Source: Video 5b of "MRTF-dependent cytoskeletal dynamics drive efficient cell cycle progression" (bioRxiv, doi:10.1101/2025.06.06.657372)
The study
The authors use SV40-immortalised mouse embryonic fibroblasts (MEFs) to ask what MRTF-A and MRTF-B, cofactors of the transcription factor SRF, do in cell behaviour. The cells lack Mrtfa and carry a floxed Mrtfb that 4-hydroxytamoxifen (4OHT) deletes. A doxycycline (Dox)-inducible construct supplies HA-tagged MRTF-A together with GFP.

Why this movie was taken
It belongs to a set comparing untreated cells, 4OHT-treated cells, and 4OHT-treated cells given Dox. By its file caption, this is the last condition: day 12 after 4OHT, Dox added 1 h before imaging. It is a single panel of label-free Phasefocus Livecyte phase images (10x objective, sparsely seeded cells) in greyscale; GFP is in a companion movie and not shown here. About 2 images per hour, 140 frames. The printed clock runs from 000 to 4309, apparently minutes (about 72 h), although the video legend says 40 h. No scale bar is visible.

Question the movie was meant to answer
What do the shape, movement and number of these cells do over time after Dox is added?

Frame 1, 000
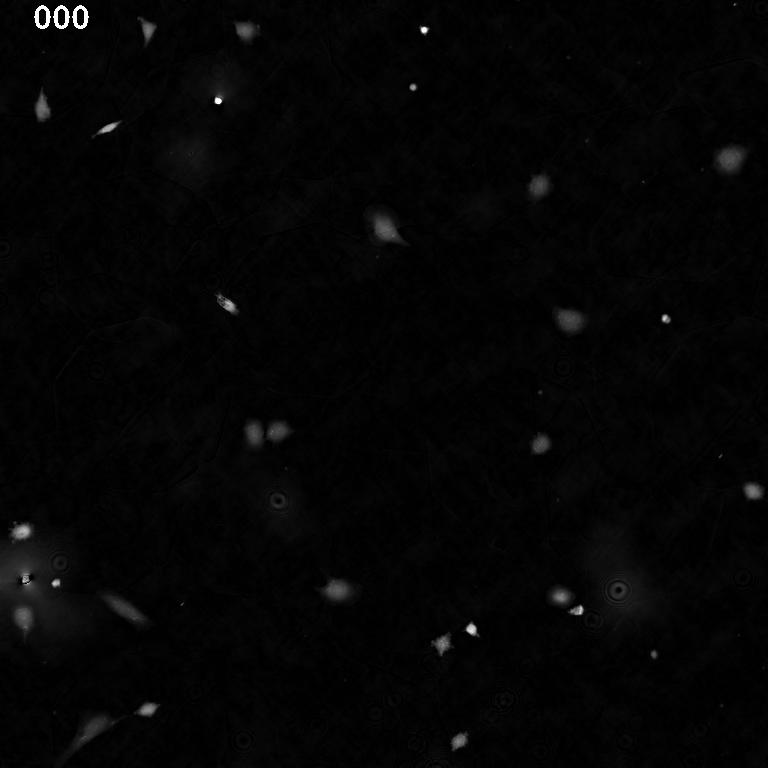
These are fibroblasts whose shape, traction and crawling depend on actin, and MRTF links that actin to gene expression. In other work, monomeric G-actin binds MRTF and keeps it cytoplasmic. When Rho signalling drives actin into filaments, MRTF is freed to enter the nucleus and, with SRF, switches on genes for actin, myosin regulators and adhesion proteins, so the cytoskeleton helps control its own supply. These cells lack Mrtfa, and twelve days after 4OHT most should also have lost Mrtfb and run down the proteins it sustained. Dox now supplies HA-MRTF-A, testing whether the resulting state can be reversed.

One hour into Dox, new MRTF-A has probably only begun to accumulate, so this frame is close to the depleted baseline. Roughly two dozen cells lie scattered, mostly without contacts. Many have compact, rounded or blunt bodies with at most one short tail, and only a few are spindle-shaped or triangular, which suggests weak spreading and polarity; phase signal follows optical thickness, however, so very thin lamellae could be missed. Two adjacent, similar-sized cells may be recent daughters, but one frame cannot show that. The small, intensely refractile bodies are probably rounded or dying cells, or fragments. Movement and proliferation cannot yet be judged.

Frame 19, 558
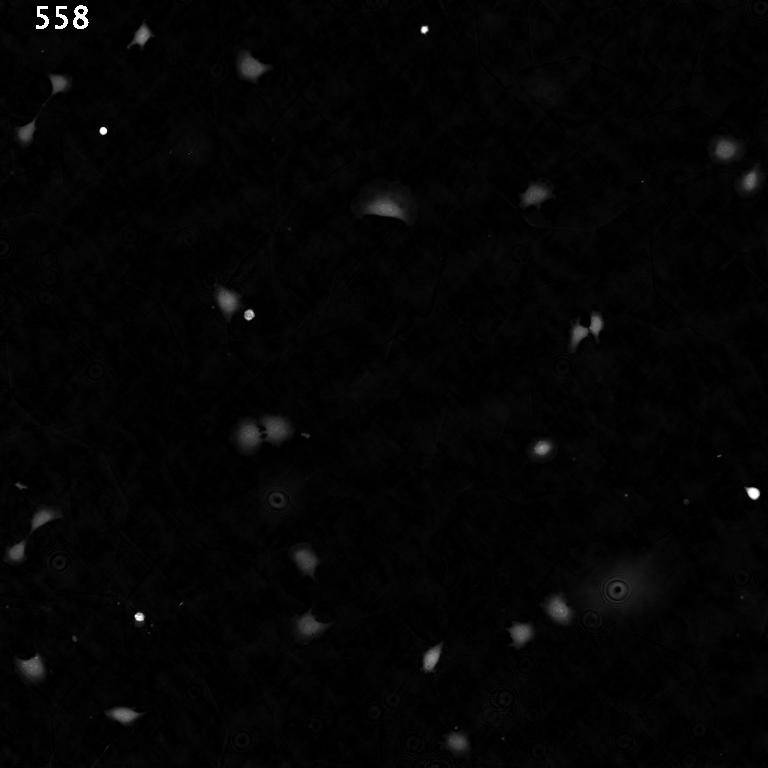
The population is actively cycling. At least five cells round up and split over these nine hours, the first around clock 093–186 and the latest by 558, and two young sister pairs are still joined by thin strands. Cells dividing this early were probably already committed before new MRTF-A could change much. In the companion movie without Dox, 4OHT-treated cells also multiply, so MRTF loss does not block the cycle completely and these divisions are not in themselves evidence of rescue.

Shape is beginning to diversify. One teardrop-shaped cell spreads from about clock 372 into a broad fan with a concave rear, as expected when actin assembly drives a wide lamella and myosin pulls in the back. In the companion GFP movie this cell's signal is detectable by about 279, and just over half the cells are positive by 558, so early MRTF–SRF output is plausible, but one cell is weak evidence. Most non-dividing cells stay compact and move little, including the central pair, so adhesion and traction are probably still limited. Some cells fail: a spindle cell is replaced by a refractile body amid fragments, suggesting death, and another stays rounded for over three hours, implying death or stalled mitosis.

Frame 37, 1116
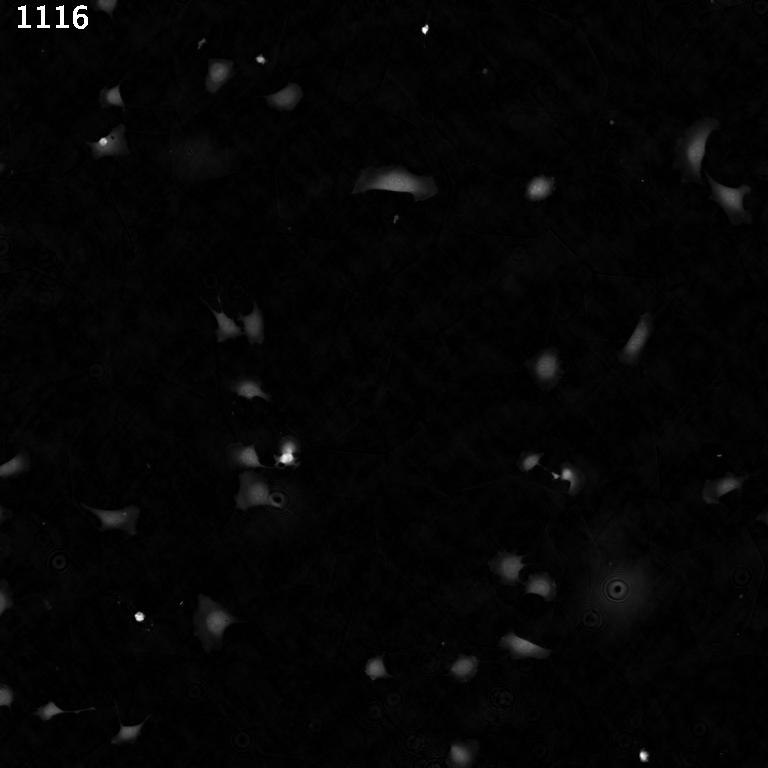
Cells spread and move a little more, but this cannot yet be credited to MRTF-A. By roughly 20 h of Dox most cells are GFP-positive in the companion movie, so new MRTF-A is available; yet median displacement and the share of elongated cells are still about the same as in the companion movie without Dox, so recovery after plating could explain much of the change. The two cells near the right edge go from rounded to a crescent and a multi-pointed form by about clock 930, other cells flatten visibly, and the early fan-shaped cell widens further while barely travelling. Spread cells can therefore still lack directional movement.

One cell below the central pair crawls several body lengths with a broad front and trailing tail. It is among the brightest GFP cells, as expected if the best expressers recover traction first, though one cell cannot show that. Young sisters also separate.

The central pair, static until about 837, draws apart and both members then divide. One is a ball at 961, a beaded chain at 992 and two flattening daughters by 1023; the other is a beaded chain at 1085 and a refractile doublet at 1116, probably in the same blebbing exit from mitosis. Several more cells divide, raising the count from about 25 to roughly 35, some perhaps by entry. Some cells remain compact, perhaps through uneven MRTF-A expression.

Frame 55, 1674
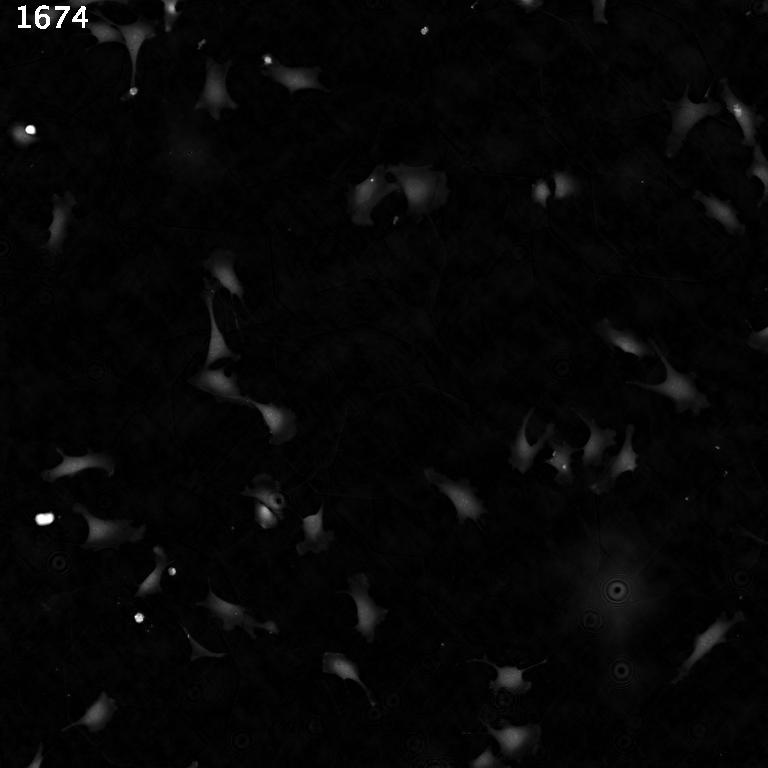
Polarised, contractile shapes now dominate, and this is where MRTF-A restoration separates from mere recovery. After about 29 h of Dox most formerly compact cells have become spindles, triangles or fans with tapering tails, implying that protrusion, adhesion and rear contraction work together. In the companion movie without Dox, cells at the same clock time remain mostly compact and move roughly half as far per image. In the GFP movie over 90% of the cells here are now positive, and at least one compact cell near the top elongates without dividing, so outgrowth of a few cells that kept Mrtfb is an unlikely explanation.

Crawling is now widespread, and many cells shift by a body length or more between views about 1.5 h apart. The early fan-shaped cell instead rounds and divides by clock 1302; its daughters respread broadly but barely travel. Another cell divides around 1395, and its daughters become long spindles by 1488, showing rapid rebuilding of adhesion after mitosis. The refractile central doublet has become two crescent-shaped cells by 1147, completing its division.

Further divisions, plus some entry, raise the count to roughly 45. One cell stays compact until dividing around 1581. It has no detectable GFP, so a cell apparently lacking restored MRTF-A can still divide although it spreads poorly.

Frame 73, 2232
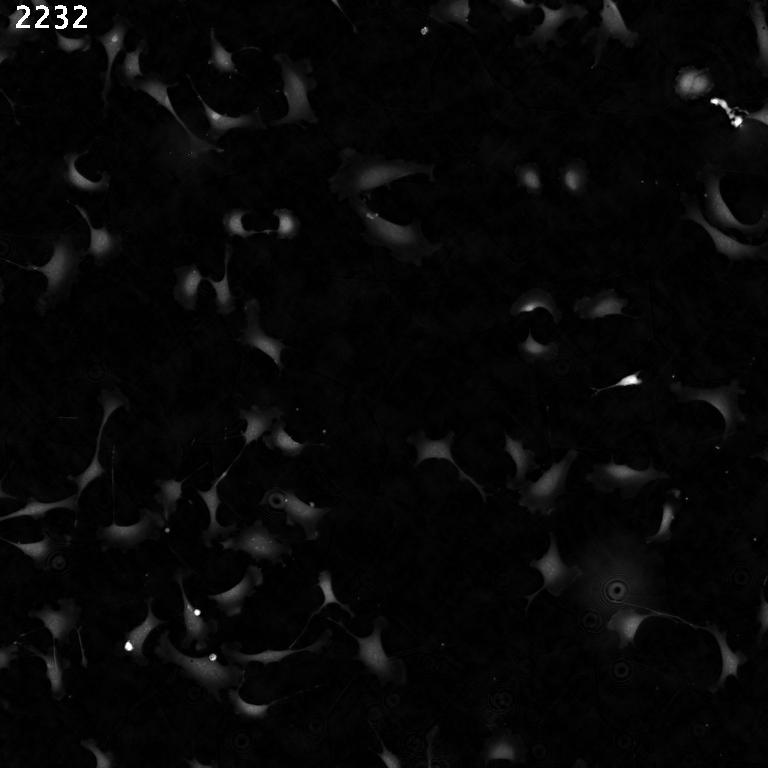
MRTF-A-restored cells now combine fast crawling with repeated division, as expected if the rebuilt cytoskeleton supplies traction without stopping the cell cycle. Many move so far between views 1.5 h apart that individuals are hard to follow; their typical displacement per image is now about three times that of the companion cells without Dox. Contacts form and break: the chain of cells left of centre and the cluster right of centre both disperse. Traction is visible in the lower-left group, where a refractile fragment that had stayed put until 2046 is dragged along by a cell touching it.

Two cells that are round at 2139 become sister pairs by 2232, one still joined by a strand. With further divisions and some entry, the field now holds roughly 65 cells.

Recovery is not universal. The sisters born around 1581 remain compact and barely separate over 11 h, so slow respreading after mitosis cannot explain them. The companion GFP movie shows no detectable signal in either one, while over 90% of cells are positive, so they probably lack the induced MRTF-A and act as an internal negative control. The large fan-shaped daughters, which are GFP-positive, lengthen but stay near each other, showing that spreading and migration can uncouple. The bright, beaded body near the upper right was a smooth ball at 2201, so it is probably a blebbing, newly cleaved pair.

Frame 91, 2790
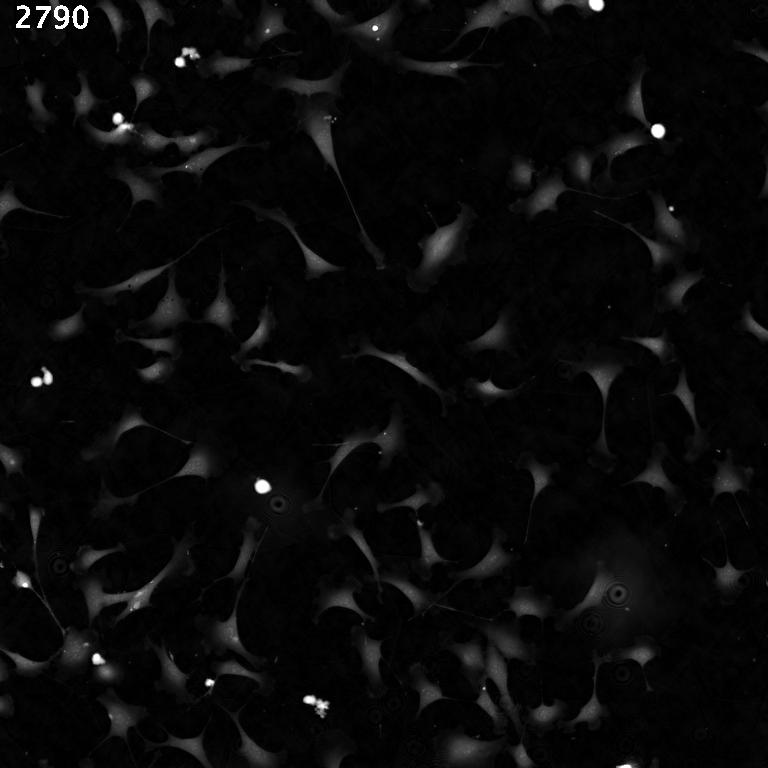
MRTF-A-restored cells keep migrating and dividing as the field fills, from about 65 to roughly 100 cells, with some entry possible. Rounding up releases most adhesions for mitosis, and traction machinery is rebuilt quickly afterwards: a blebbing doublet in the lower left at 2325 is replaced by flattening cells by 2418, probably its daughters. Most of these refractile bodies vanish between views, so they are mainly dividing cells. The beaded body near the upper right likewise gives way to flattened cells by 2263, completing its division.

The two large fan-shaped daughters finally separate after about 2511. By 2790 one trails a very long tail, suggesting the front now advances faster than rear adhesions release. Poor migration in these GFP-positive cells was therefore a delay, not a fixed state.

The compact sisters born around 1581 barely move and do not visibly divide over 20 h while neighbours do both. In the companion GFP movie they still show no detectable signal, although GFP-positive neighbours spread and crawl right up to them. Poor spreading therefore follows the cells that lack the induced construct and not the place they occupy, which supports a cell-autonomous need for MRTF-A; a separate arrest of the cell cycle remains possible.

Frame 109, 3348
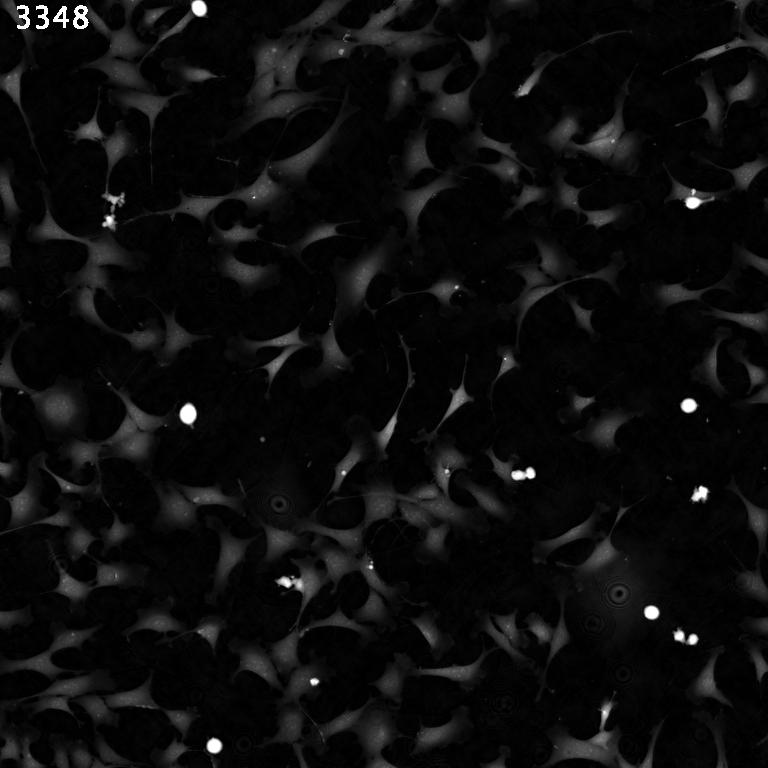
Proliferation in the Dox-treated cells now outpaces what I described at the start: the field rises from roughly 100 to about 160 cells in nine clock hours, compared with about 25 to 35 over the first 18. Since 1116 the number has doubled about every 15–20 h, while the companion cells without Dox double only about every 30 h. That fits restored MRTF-A–SRF output supporting both division and traction, and shows that MRTF loss slows proliferation without abolishing it, though some cells enter from outside. Several round or paired refractile cells appear in nearly every view, and most are gone by the next. One doublet at lower left at 2883 is replaced by beaded, flattening cells by 2976, so rapid respreading after mitosis continues. The ragged body at upper left was a ball 30 minutes earlier, so it is more likely cleaving than dying.

Crowding now brings the cells into overlapping networks, with aligned bundles along the top, yet contact does not arrest them: a cluster formed at lower left by 3162 rearranges by 3255. SV40 large T, which disables p53 and Rb, probably weakens density-dependent arrest. One of the compact sisters still sits in place without detectable GFP until about 3131, after which crowding hides it.

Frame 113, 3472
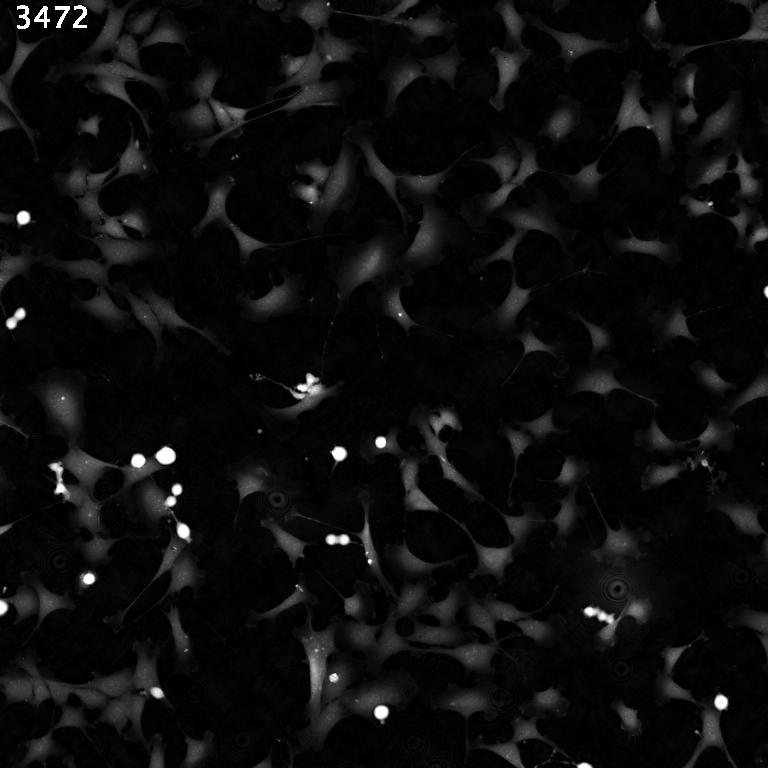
MRTF-A-restored cells repeatedly take down and rebuild their adhesions to divide. Rounded cells and doublets rise from roughly ten to nearly twenty over about two clock hours, hinting at a burst of mitosis, although counts in single views fluctuate. Near the centre, a spindle cell pulls in its long processes and is round by 3379. A doublet right of centre has flattened by then, and a pair seen at 3441 is a beaded, spreading form by 3472. Cortical actomyosin probably drives the rounding, with adhesion and protrusion restored within about 30–60 minutes.

Most ragged bodies at 3348 flatten or disperse into processes, as expected of blebbing daughters and not of dying cells. Two bodies behave differently: one unusually large left-of-centre cell stays round throughout, although the same site held a broad, flat cell just before, suggesting delayed mitosis in a cell that may already be polyploid, while a small persistent body near the bottom is probably dead material. Meanwhile the crowded lower-centre network loosens as its cells crawl apart, so contacts remain temporary.

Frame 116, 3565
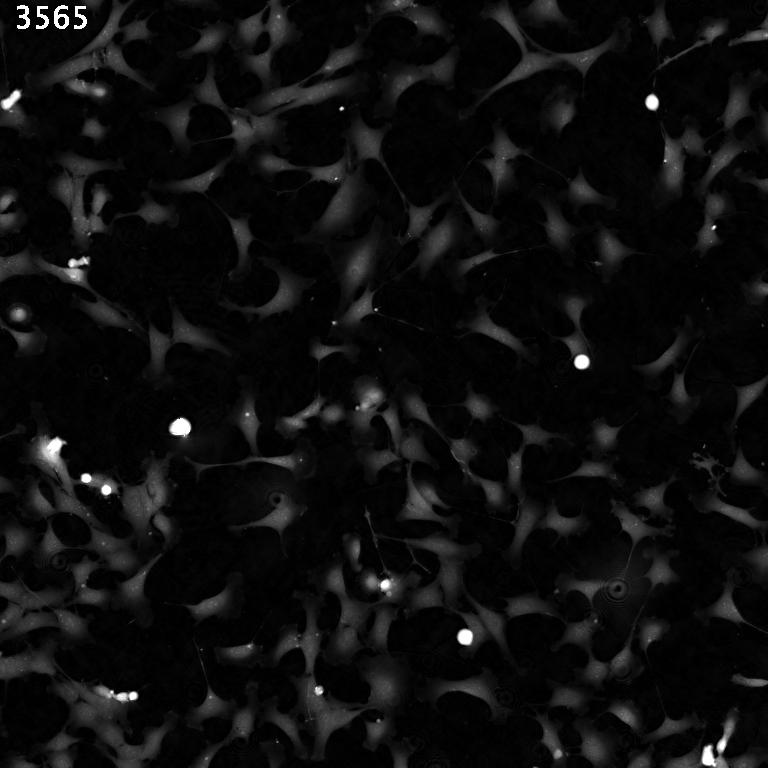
MRTF-A-restored cells are completing a wave of division and respreading. Rounded or beaded bodies fall from nearly twenty to about a dozen, while flattened cells fill more of the lower half. This supports a transient burst of mitosis, not a lasting rise. A beaded form left of centre is replaced by two joined, flattened cells at 3503, and these have probably separated by 3534, so daughters regain adhesion and traction quickly. Entry into mitosis continues: a broad cell at left probably withdraws into a ball by 3503 and is becoming irregular by 3565, while isolated round cells appear elsewhere.

Division is not uniformly normal. The large left-of-centre cell has now stayed round for over 3.5 h, strengthening the case for mitotic delay, although dying is possible. Three- and four-lobed clusters nearby could be blebbing daughters, neighbouring divisions or multipolar mitosis, which SV40 large T can promote; DNA labelling would distinguish these. The small persistent body near the bottom still neither divides nor spreads, as expected of dead material.

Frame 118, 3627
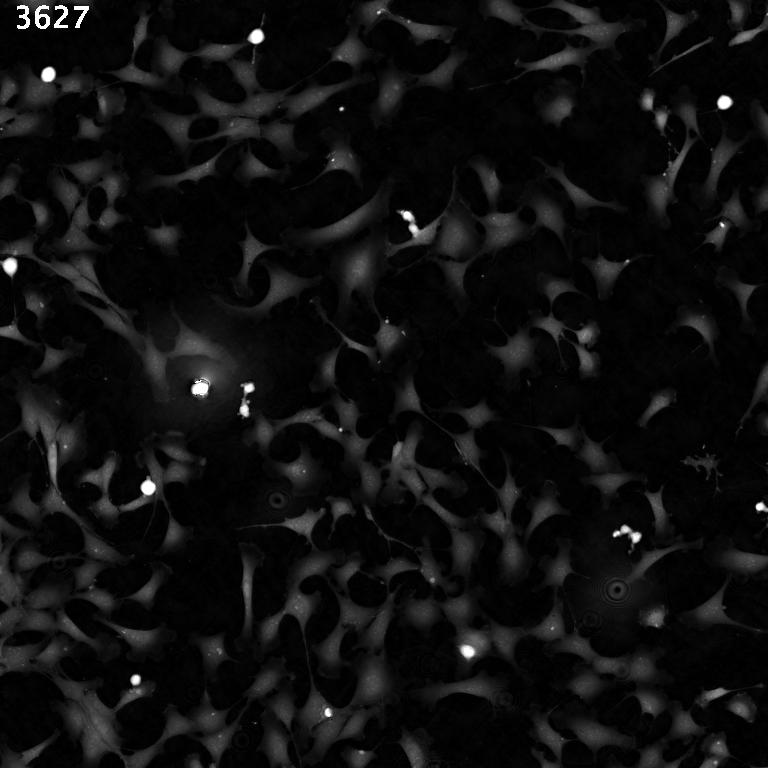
MRTF-A-restored cells keep entering and leaving mitosis quickly, and this interval lets the timing be read from single cells. A spindle cell left of centre pulls in its tails and is round by 3596, then a doublet by 3627, so rounding and cleavage take about an hour. Another round cell, upper-centre, likewise becomes paired in one step. Right of centre and at upper right, round cells become beaded at 3596 and are flattening pairs by 3627. Cortical tension probably relaxes as adhesions and protrusions re-form.

The multilobed bodies at left and lower left mostly resolve into spreading cells, making blebbing daughters likelier than multipolar mitosis. About a dozen rounded bodies remain, so losses are matched by new entries.

The large round cell is still undivided after more than 4.5 h and has shifted position, suggesting loose attachment. Mitotic arrest or death remains possible; its newly ragged rim may be a phase-reconstruction error in such a thick cell.

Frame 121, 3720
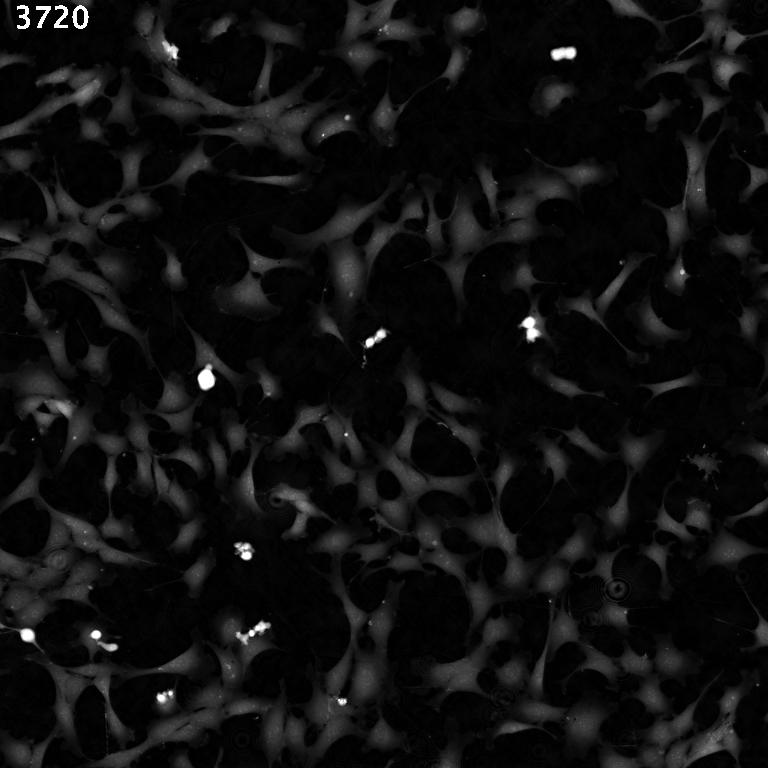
MRTF-A-restored cells can now be followed through a whole mitotic cycle of adhesion loss and recovery in about 1.5 h. Left of centre, a tailed polarised cell withdraws its processes into a ball by 3658, becomes an elongated doublet by 3689, and is two joined, flattened cells by 3720. A star-shaped cell right of centre takes the same path more slowly: round at 3658, doublet at 3689, still lobed at 3720. Rounding takes only about 30 minutes, probably because focal adhesions disassemble as cortical myosin tension rises. Respreading is more variable, as expected if daughters must rebuild adhesions and protrusions.

About a dozen rounded bodies remain as new entries replace exits, so cycling continues despite the crowding.

The large round cell is still undivided after more than 6 h. Its ragged rim has gone, supporting a reconstruction error, but it now carries a small bleb. Mitotic arrest or early death both fit. The small body near the bottom persists, probably dead.

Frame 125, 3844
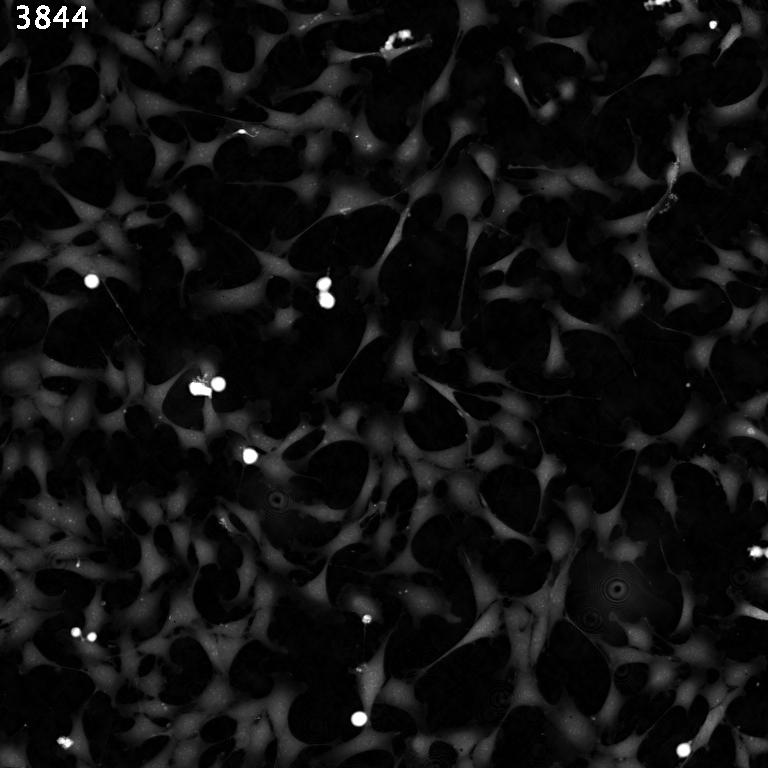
MRTF-A-restored cells keep turning over adhesion at a steady pace: about a dozen rounded or paired bodies remain, mostly different cells from those at 3720. Near the centre, one cell is a ball at 3813 and a doublet by 3844, so cleavage takes only about 30 minutes. The earlier central doublet is already a pair of flattened cells joined by a strand at 3751. The lobed bodies at lower left also flatten within an hour, again favouring blebbing daughters over death. One rounded cell at upper left keeps a long, thin fibre, probably a residual attachment useful for respreading.

Traction persists as well: the small body near the bottom, probably dead, is now carried upward alongside moving cells.

Exceptions remain. Two small round bodies at lower left stay paired and unspread for two hours, with a thin bridge between them at 3813. They come from a ball that was elongating by 3689, so they are probably real daughters that are slow to rebuild adhesion. The large cell, abnormal for over 8 h, becomes angular and ragged. The ball beside it is probably its tailed neighbour rounding, though unequal cleavage is possible; death or arrest still fits.

